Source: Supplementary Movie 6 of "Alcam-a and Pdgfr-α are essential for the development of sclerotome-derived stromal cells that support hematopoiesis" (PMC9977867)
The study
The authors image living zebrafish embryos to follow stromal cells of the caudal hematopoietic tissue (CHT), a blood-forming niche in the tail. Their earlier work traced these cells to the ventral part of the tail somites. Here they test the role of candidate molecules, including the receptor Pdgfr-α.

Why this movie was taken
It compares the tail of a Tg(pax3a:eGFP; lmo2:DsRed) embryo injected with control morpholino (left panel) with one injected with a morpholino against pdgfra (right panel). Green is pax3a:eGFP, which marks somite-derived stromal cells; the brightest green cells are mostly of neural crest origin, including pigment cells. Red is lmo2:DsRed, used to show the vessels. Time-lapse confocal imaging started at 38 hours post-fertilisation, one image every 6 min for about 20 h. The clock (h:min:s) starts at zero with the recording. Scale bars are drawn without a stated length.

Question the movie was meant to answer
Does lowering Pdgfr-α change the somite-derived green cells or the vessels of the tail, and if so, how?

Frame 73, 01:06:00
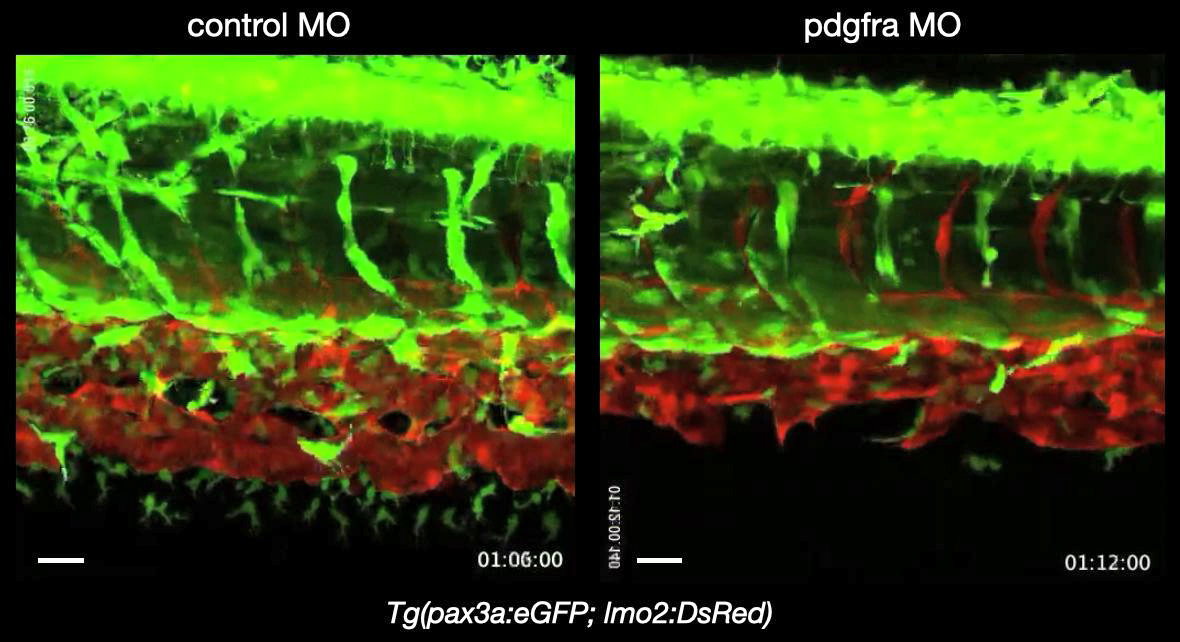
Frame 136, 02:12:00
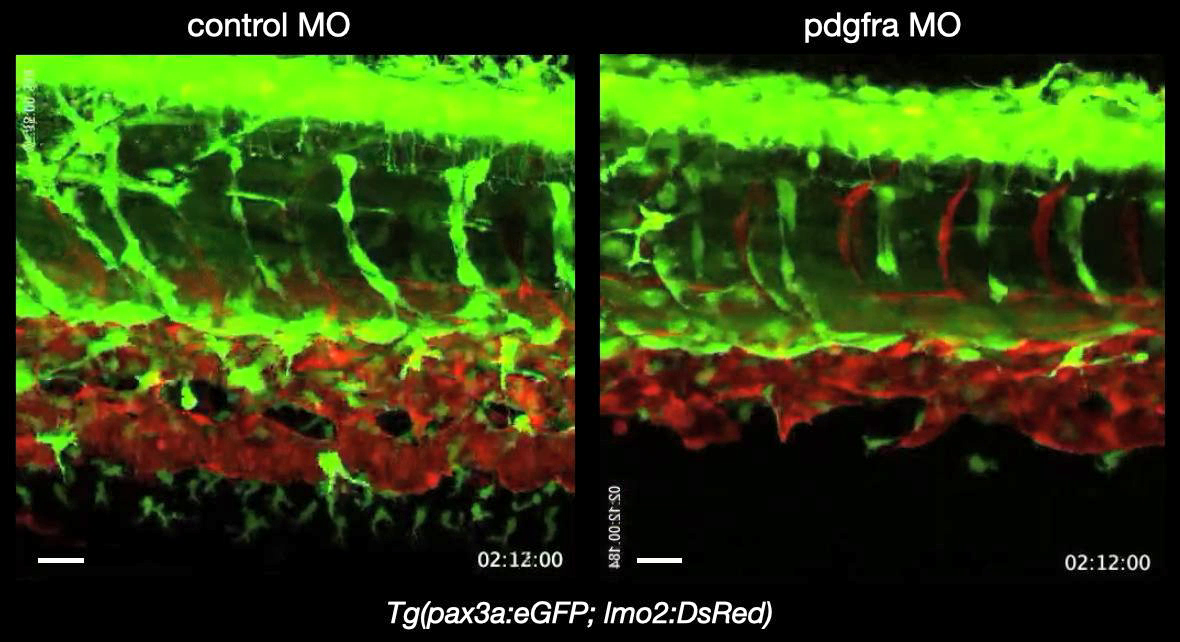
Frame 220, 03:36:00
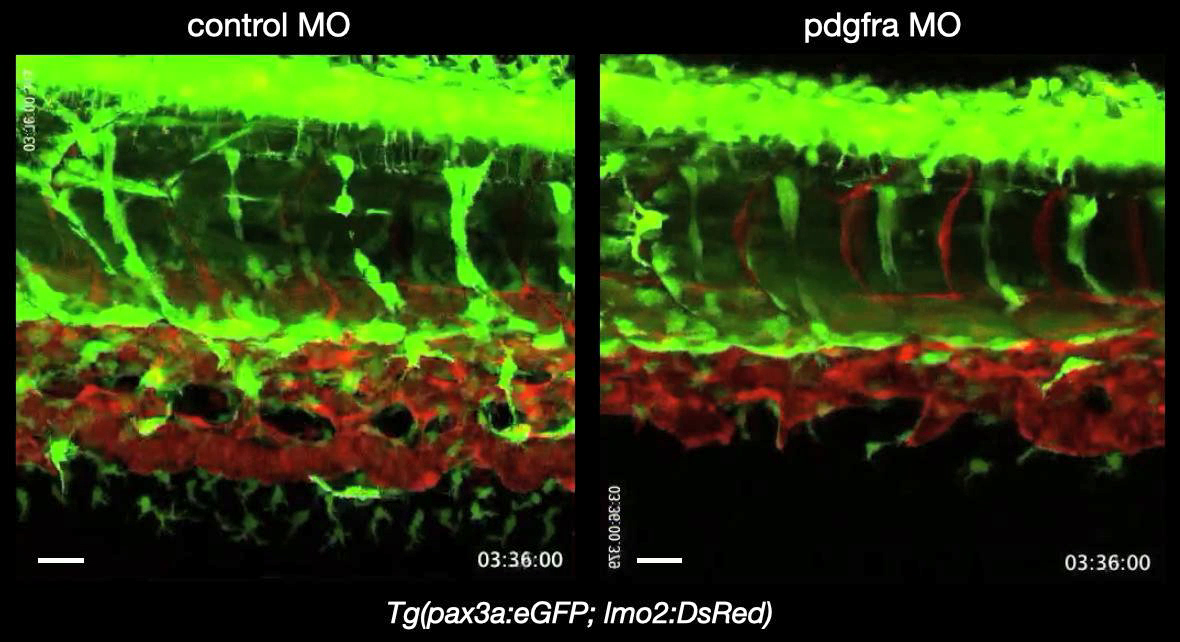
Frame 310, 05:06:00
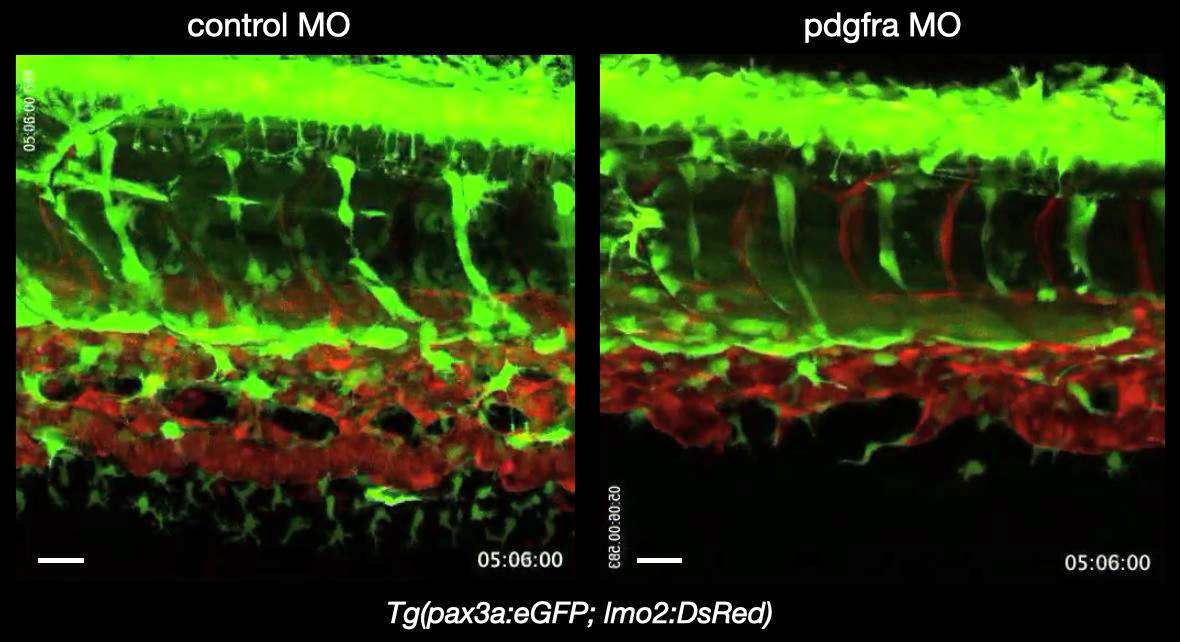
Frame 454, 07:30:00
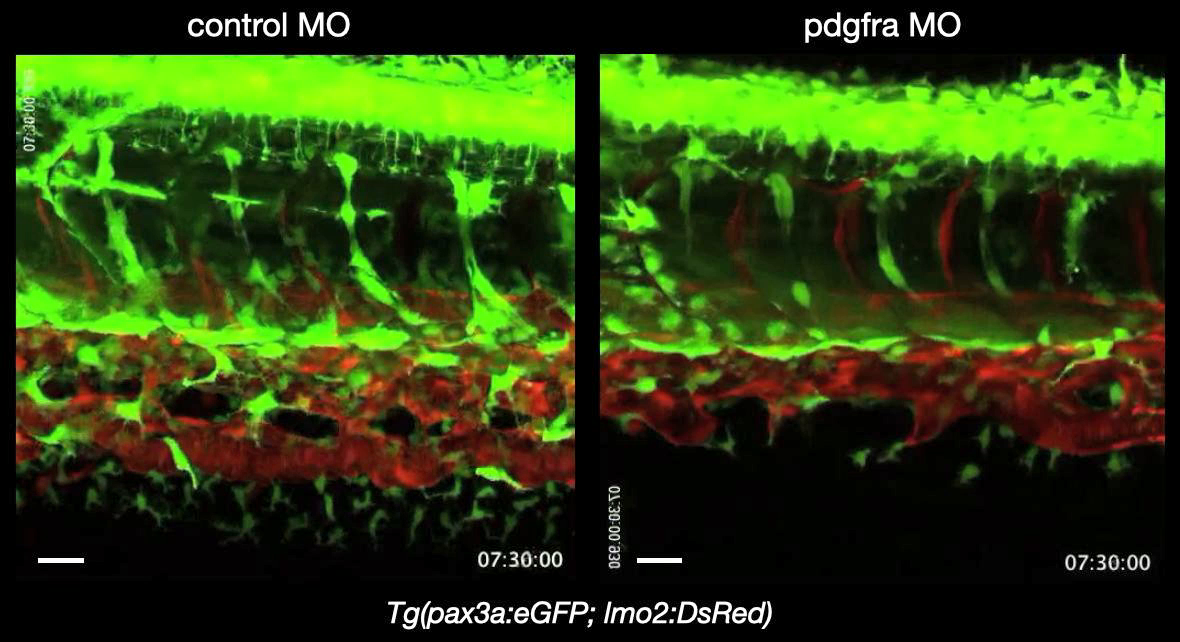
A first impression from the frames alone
Control spinal cord builds a comb, then a lattice, of fine pax3a:eGFP-positive processes that barely appears in the morphant. The notes treat the bright dorsal tissue as background. In the control, sparse fine vertical processes hang from the bright dorsal cord early on. They become a regular comb by about 05:00 and a branched lattice with small bodies from about 12:00. At matched times the morphant keeps a blunt border with only short irregular projections. Dorsal neural tube expresses pax3, so these processes are probably inherited eGFP in differentiating neurons or their descending axons; radial glia or crest-derived cells on the cord surface are alternatives. A neural difference would argue against a purely stromal defect. It could reflect delayed or altered neural maturation, a different imaging depth, or morpholino toxicity.

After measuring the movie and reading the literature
Fewer growing nerve fibres in one morphant's cord
In one control zebrafish tail, fine green fibres that look like nerve-cell axons form a dense comb down the spinal cord, while the one Pdgfr-alpha knockdown embryo beside it shows about half to two-thirds as many, a difference whose cause is untested.

This is one control embryo beside one pdgfra morphant. The tests needed to assign a cause could not be run: a second pair, depth-matched stacks, a neuronal marker, a p53 control and rescue.

The bright dorsal band is the spinal cord. In the control, fine processes hang from its lower border; they are few at first, regular by about 5 h and dense, with a bright ventral line, after about 12 h. The morphant keeps a scalloped edge with scattered processes.

Two processes were followed, one in each embryo. Each has a bright tip that reaches the lower edge of the cord and turns or spreads along it, as a growing axon does. That the whole comb consists of axons is an inference from these two.

Late in the recording, linked vertical ridges number about 21 in the control and 14 in the morphant, or 19 and 9.6 at a stricter threshold. The late gap survives blurring the control. Several measurements cut against a stronger claim. In the first hour strict counts are nearly equal (7.2 and 6.2), and a blurred control matches the morphant. A null band over the notochord gives 5.5-11 in the morphant, as high as its early counts. After subtracting the null, both embryos gain by a similar amount, the morphant from a lower start, so it may be building its comb late; but a second count shows no clear rise. 'Barely appears' is thus too strong.

The cause is open. The morphant has shorter segments (about 100 against 115 px at near-equal scale bars), fitting a less advanced or more posterior field, yet a pure delay would need about 19 h. Its border softens late (36 to 28), so depth may contribute. Morpholinos can lower neuronal markers through Tp53 (PMC3111810), the nearest paper I opened; what is left as new is only this one embryo's sparser comb.

In the parts read, the paper uses the movie only for stromal cells and veins. Figs 1 and 3 and Supplementary Figs 1, 5 and 6 were viewed; Figs 2 and 4-7 and Supplementary Figs 2-4 were not and now cannot be. The crispant image at 48 hpf shows a similar fringed cord border in control and pdgfra crispant but cannot resolve axons. The other movies opened cannot test the point.

So the control comb is real, the morphant's late count is lower in this one pair, and a neural role for Pdgfr-alpha is untested and unlikely on this evidence.

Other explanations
1. Stage, axial level or slow development (about 35%). For: segment spacing 100 v 115 px; similar null-subtracted gain. Against: size of the delay needed; spacing may instead be a morphant feature, as the crispant also looks shorter-segmented by eye.
2. Imaging depth, focus or projection range (about 28%). For: morphant border softens from 36 to 28; blurring the control removes most of the early difference. Against: morphant border is as sharp as control early; the late difference survives a 2 px blur.
3. Morpholino off-target effect on neurons (about 22%). For: known for other morpholinos (PMC3111810). Against: no mass cell death noticed, but this was not measured.
4. Pdgfr-alpha-dependent neural effect, direct or through missing sclerotome cells (about 8%). Against: one embryo; the crispant image shows no clear loss, though it cannot resolve axons.
5. Other or mixed (about 7%).
Separate question of identity: radial glia or surface crest cells rather than axons (about 20%). Against for the two followed processes: a tip that moves and then turns. Not tested for the rest.

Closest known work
PMC3111810 (opened by passages) is the nearest opened: morpholinos lower proneural and neuronal markers through Tp53, rescued by tp53 co-knockdown. Same: an apparent neural deficit after a morpholino. Differs: hindbrain, other genes, marker loss. Left as new: only that one pdgfra morphant shows fewer pax3a:eGFP fibres in the tail cord.
PMC9977867 (source, opened): same movie; stromal and venous defects, not the cord.
PMC2849013 (opened by passages): Pax2/8 spinal interneurons; glycinergic neurons more than double between 24 and 48 h. Differs: no pax3a line, no pdgfra.
Listing only, not opened: PMC5179070 (crest is prone to morpholino artefacts); PMC3507651 and PMC5154073 (zebrafish commissural axons); PMC5298878 and PMC5374395 (pdgfra mutants, heart).
Nine title-and-abstract searches found no report of spinal axon loss in pdgfra-deficient zebrafish; this is weak evidence of absence.

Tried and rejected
Movies 2, 8 and 9 as replicates: wrong stage or field. Supplementary Fig. 5D as a crispant test: cannot resolve axons. My own earlier statement that the morphant has clearly fewer processes from the first frame: withdrawn, since strict counts are nearly equal then and a blurred control matches it. Dimming test: withdrawn as redundant with the strict threshold. Late difference due to blur alone: not supported up to sigma 2 px. Cord thickness: not pursued; one threshold on a saturated band, and the follow-up script did not run because calls ran out.

